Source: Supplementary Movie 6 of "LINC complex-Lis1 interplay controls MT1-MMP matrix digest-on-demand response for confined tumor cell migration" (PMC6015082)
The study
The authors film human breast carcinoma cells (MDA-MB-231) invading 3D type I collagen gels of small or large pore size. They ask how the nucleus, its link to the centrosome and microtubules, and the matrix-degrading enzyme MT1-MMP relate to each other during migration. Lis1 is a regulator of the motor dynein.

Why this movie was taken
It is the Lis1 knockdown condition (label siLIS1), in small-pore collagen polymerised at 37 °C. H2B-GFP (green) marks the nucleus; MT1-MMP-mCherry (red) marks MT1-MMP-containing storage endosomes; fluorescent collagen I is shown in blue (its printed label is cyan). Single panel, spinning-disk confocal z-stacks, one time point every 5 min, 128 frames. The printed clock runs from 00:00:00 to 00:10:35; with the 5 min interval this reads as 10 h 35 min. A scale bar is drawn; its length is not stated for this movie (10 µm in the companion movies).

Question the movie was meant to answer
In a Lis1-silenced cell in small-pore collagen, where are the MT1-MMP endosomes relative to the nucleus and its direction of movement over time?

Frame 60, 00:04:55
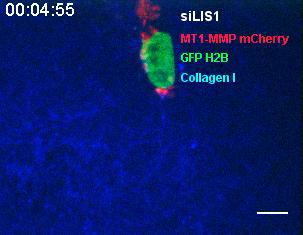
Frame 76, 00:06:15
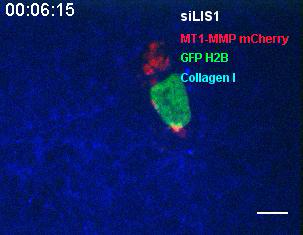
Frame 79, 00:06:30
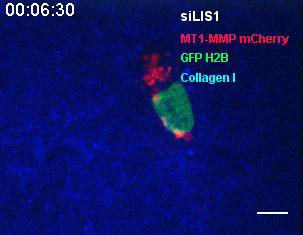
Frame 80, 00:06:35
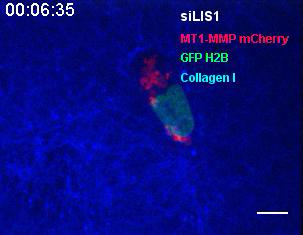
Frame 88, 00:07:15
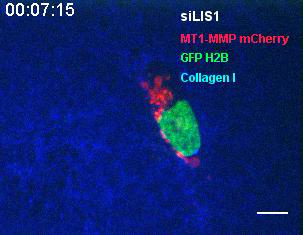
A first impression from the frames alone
The split endosome stores keep their nuclear sides through a reversal, so the small one leads and the large one trails. Frames: after the nucleus turns back, the compact rear cluster becomes the leader and the former front group becomes the trailing store. The trailing store still holds just under half of the visible signal at 09:20 and remains behind at 10:35. Knowledge: dynein, helped by Lis1, normally carries endosomes toward the centrosome and helps couple the centrosome to the nucleus. Inference: endosome position here keeps a memory of the old polarity, and weak dynein or a centrosome left on the old side would both explain it. One cell cannot prove cause.

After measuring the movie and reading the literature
Enzyme stores trail after a Lis1-poor nucleus reverses
In the one Lis1-depleted cancer cell filmed, most of the matrix-cutting enzyme stores stayed behind the nucleus for about four hours of travel after it turned round, whereas in the one control cell that turned round most stores reached the new front in about two hours.

What is missing comes first: this is one reversal in one siLIS1 cell, set against one control reversal. There is no centrosome label, cell outline or rescue, so cause is untested.

The nucleus first moves up the field, pauses, and turns back near frame 58 (04:45). Against nearly stationary collagen it runs down until frame 108 (08:55), about 114 px, or 37 um if the bar is 10 um. MT1-MMP stores sit at both ends of the nucleus; after the turn the small lower store leads and the large upper one trails. The leading side holds roughly a fifth to a third of the signal during the run, with a maximum of 0.37. The trailing store stays with this nucleus over more than 100 px, so a second cell is unlikely.

Several measurements go against the first reading. The trailing side at 09:20 holds about 60-65%, not just under half, and by then the nucleus was backing up slightly. The stores do not simply keep their sides: before the turn most signal passed from the lower to the upper side along the flank within about two hours, though dim focus and cropping blur the figures. The leading share also rose from 0.17 to 0.29 late in the run, and touched about half in one late frame by a stricter threshold, so relocation may have been slow and not absent.

The control cell in Movie 1 is the useful comparison. Its stores trail after the turn too, then stream round the nucleus; half have crossed by 110-125 min and 59-69 px, and 80% or more lie in front by the end. A lag is therefore normal. What differs here is that no sustained crossing came in twice the time and nearly twice the distance. An LMNA over-expressing cell relocated within about an hour by eye; a DN-KASH cell trailed at first but was not tracked to completion.

The source paper, the nearest that I opened, reports lost front polarity after Lis1 loss, plots a two-lobed distribution from 74 pooled cells, and finds the centrosome seldom ahead of the nucleus. In what I read it does not time relocation after a turn; only that is left as new. It argues against a general transport defect, and the earlier flank transfer agrees. I favour two pools carried with the cell, at about even odds, with ordinary variation in lag and a bipolar cell shuttling its nucleus as serious rivals. Aligning many reversals in siNT, siLis1 and rescued cells would settle it.

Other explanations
1. Ordinary lag, only longer by cell-to-cell variation (25%). For: the single control also trails for ~2 h; this cell's leading share was rising at frames 97-109; 1 cell against 1 cell cannot exclude variation. Against: roughly twice the time and nearly twice the distance with no sustained crossing.
2. A bipolar cell shuttling its nucleus between two protrusions, never truly repolarised (20%). For: the nucleus hovers and backs up after frame 108, both poles stay occupied. Against: a long steady run. Cell outline is unlabelled, so untested; overlaps with the best explanation.
3. Weak dynein transport of endosomes as sole cause (under 5%). Against: endosomes moved along the flank earlier, and the paper states that overall endosome distribution is unchanged after Lis1 knockdown, unlike dynamitin over-expression (2D cells).
4. Second cell's store: unlikely, since it stays with this nucleus for >100 px, but no cell outline is shown.
5. Display, focus, cropping or drift: affects values before the turn, but not the sign during the run.

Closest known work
Nearest and only paper opened: PMC6015082 (source). Same: cells, gel, pooled loss of front polarity and two-lobed distribution in siLis1, centrosome rarely ahead. What is left as new: reversal-aligned timing, in 1 siLIS1 cell and 1 control cell.
Not opened, abstracts from search only: PMC8963884, RPE1 nucleus-Golgi axis aligns with migration and polarised trafficking turns to protrusions with a 20-min delay; differs in system, organelle and no Lis1. PMC9179490, centrosome mostly behind the nucleus in Dictyostelium. PMC7153896, delayed repolarisation on microlanes. PMC9355896, KIF3A/KIF13A carry MT1-MMP vesicles.

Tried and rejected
Stage drift, duplicate frames and threshold choice as causes. Second-cell origin of the trailing store, judged unlikely. Strict side-keeping: rejected, because most signal crossed before the turn and a cluster joined the lower pole later. Tracking DN-KASH through its touching nuclei failed and automatic LMNA tracking stopped before its turn, so the rest of those two reversals is by eye. Movie 2 (several nuclei) and movie 4 (no clear long reversal) were viewed, not used.

